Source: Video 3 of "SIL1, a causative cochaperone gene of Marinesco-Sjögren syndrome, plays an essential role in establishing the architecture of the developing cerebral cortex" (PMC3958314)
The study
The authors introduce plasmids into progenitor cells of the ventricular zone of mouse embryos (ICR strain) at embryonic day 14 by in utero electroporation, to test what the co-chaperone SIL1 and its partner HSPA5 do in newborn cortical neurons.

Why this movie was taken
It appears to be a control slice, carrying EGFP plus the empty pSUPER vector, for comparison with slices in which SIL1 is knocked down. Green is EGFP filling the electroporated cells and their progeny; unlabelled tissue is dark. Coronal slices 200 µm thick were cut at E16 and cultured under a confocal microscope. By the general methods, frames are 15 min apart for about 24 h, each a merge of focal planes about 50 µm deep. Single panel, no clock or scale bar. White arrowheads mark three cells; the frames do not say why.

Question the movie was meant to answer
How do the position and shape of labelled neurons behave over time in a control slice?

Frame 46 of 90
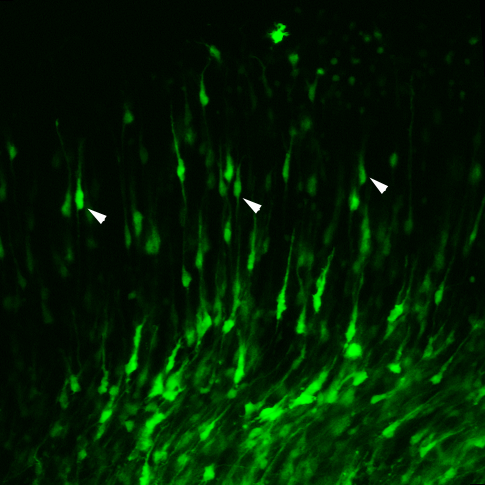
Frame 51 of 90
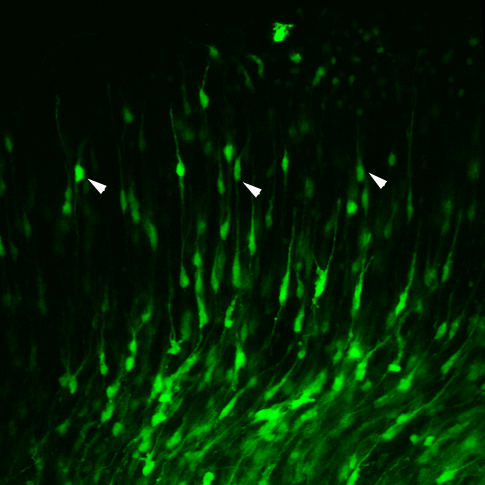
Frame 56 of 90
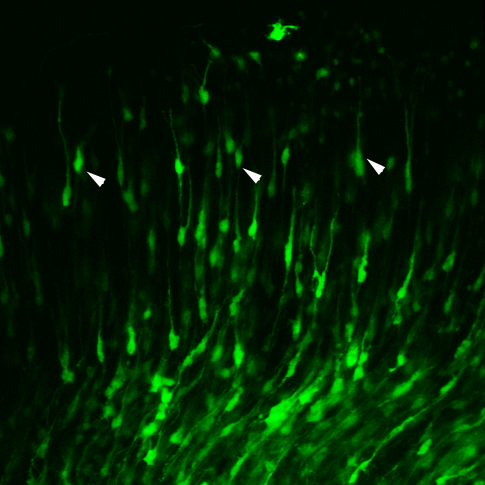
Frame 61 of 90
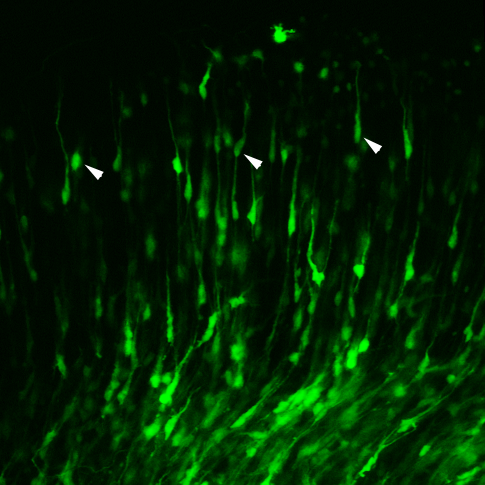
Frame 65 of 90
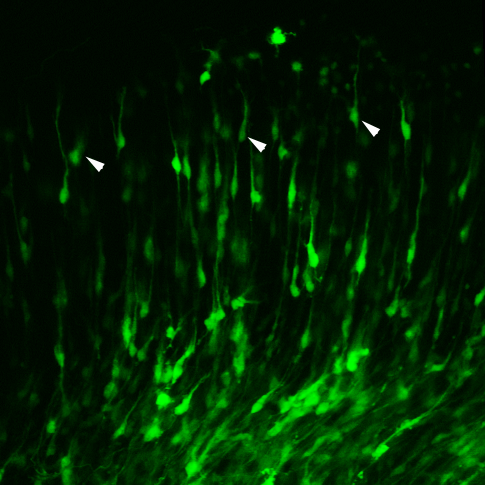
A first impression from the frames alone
Bright neurons stop for hours at similar depths well short of the pia, several with long outward processes. Seen: several neurons become nearly fixed in one depth band. They include the long-process neuron beside the left tracked cell (about 51-90), a bright one between the left and middle tracked cells (about 46-90) and one with a long process beneath the middle tracked cell (about 65-90). The formerly branched neuron and another at the right run upward and then slow in the same band (75-90). Others, including the middle and right tracked cells, lie farther out. Established: terminal translocation near the pia differs from earlier glia-guided locomotion, and the outermost immature plate is regarded as a distinct zone. Inference: neurons may wait below that zone for a cue, for free space or for a change of adhesion. A long process with a motionless soma for up to about 10 h is much longer than the pauses within steps. Slice ageing late in culture could also stop them.

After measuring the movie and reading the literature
Three cortical neurons stand still while others pass
In one control mouse cortex slice, three young neurons checked closely stayed almost still for about 5, 10 and 15 hours roughly 65 to 105 micrometres below the surface, two of them while other neurons passed by, but no single stopping line was found.

The shared stopping line is not demonstrated; a few still neurons are real.

Two tests the claim needs cannot be run here: a marker for the immature outer zone, and longer imaging to see whether parked cells resume. A third, whether stops cluster in depth, came out without a peak. Stillness late in the movie is commoner at 75-135 pixels depth than at 135-200 (0.39 against 0.26, interval of the difference 0.03-0.24, bins chosen after a first look). But it is no rarer nearer the surface, rises again at 210-245 pixels, and shows no consistent excess earlier in the movie. One trace also seems to halt much deeper and then run on.

What is seen: the three neurons named most precisely by the first reader are all nearly fixed in kymographs and close-ups. The left one holds its place for about 10 hours after frame 50 and may be the same soma present there from frame 1. The bright cell near x 168 arrives by about frame 28 and then creeps about 10 pixels in 15 hours. The cell beneath the middle arrowhead halts for 5-6 hours. Neighbours pass the first two, so focus and alignment cannot explain them. Their depths are about 67, 70 and 104 µm below the outermost labelled structure, which only stands in for the pia. Three further cells look flat in kymographs alone. These cells were chosen because they looked slow, so no frequency follows.

Whole-slice decline fits poorly: one cell stops at about 7 hours, and after frame 60 about a third of windows at 150-175 pixels depth are still fast. But several right-half cells flatten between frames 65 and 75 where tissue also drifts, so a local slice effect stays open.

The text and figure panels I read say control neurons move smoothly to the surface and trace four chosen cells per panel; they do not mention parked ones. Supplements sd10-sd15 were not opened. The nearest result I opened, a review, says neurons pause transiently beneath the outermost packed zone before their last move. What remains new is the length of the pause in three control cells and that two are passed meanwhile. Two of the three sprout extra processes while still, which fits settling as well as waiting. None of the three resumed. The cause is untested.

In the probable knockdown field fewer windows are still, but its drift was not corrected and one field per condition allows no comparison.

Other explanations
1. Early settling or differentiation of a slower subset that others overtake, about 25%. For: 2 of 3 cells are passed (left cell by the arrowhead cell at frames 42-52; x~168 at about frames 58-70), and 2 of 3 sprout extra processes while still. Against: no birthdate or identity marker; the movie ends.
2. Local damage, cut radial fibres or culture ageing, about 15%. For: several right-half cells flatten at about frames 65-75 and outer tissue there drifts. Against whole-slice decline: x~168 is still from frame 28 and the left cell probably from the start; after frame 60, 36% of 45 windows (26 track fragments) at 150-175 px depth still exceed 1.5 px/frame. Cut fibres were not tested.
3. Registration, projection or focus artefact, about 5%. For: authors' alignment wedge and tissue drift. Against: neighbours move past the still cells in the same frames.

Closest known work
PMC5410752 (passages opened), nearest: review citing Sekine 2011, neurons arriving beneath the primitive cortical zone transiently pause and switch to terminal translocation. Same: a pause short of the surface. Left as new: only its length here (about 5-15 h in 3 cells) and being passed meanwhile, with position relative to the zone unknown. The primary 2011 paper was not found or opened.
PMC3904877 (passages opened): control leading processes in the zone average ~36 µm, L1-knockdown ~61 µm with unmoved soma. Same: long process, still soma. Differs: there a knockdown effect; here a control cell with a process of roughly 60 µm by eye.
PMC6927953 (passages opened): NEUROD2 loss lowers the number of cells in the zone; no pause described in them.
PMC5709915 (passages opened): similar slice imaging; stranding reported in knockdown cells.

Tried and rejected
Global phase correlation for drift: dominated by migrating cells and arrowheads. Local dot registration failed on a software argument; long-lived dot tracks used instead. Pia from background brightness: not resolvable. Backward hand tracking: sticks to background, not used. Automatic stop list: false stops from dots and fragments, output truncated. Search for a shared stopping depth: came out against it. Not run: zone marker, drift correction of other2, random-stop null per verified cell, tracking in the crops.

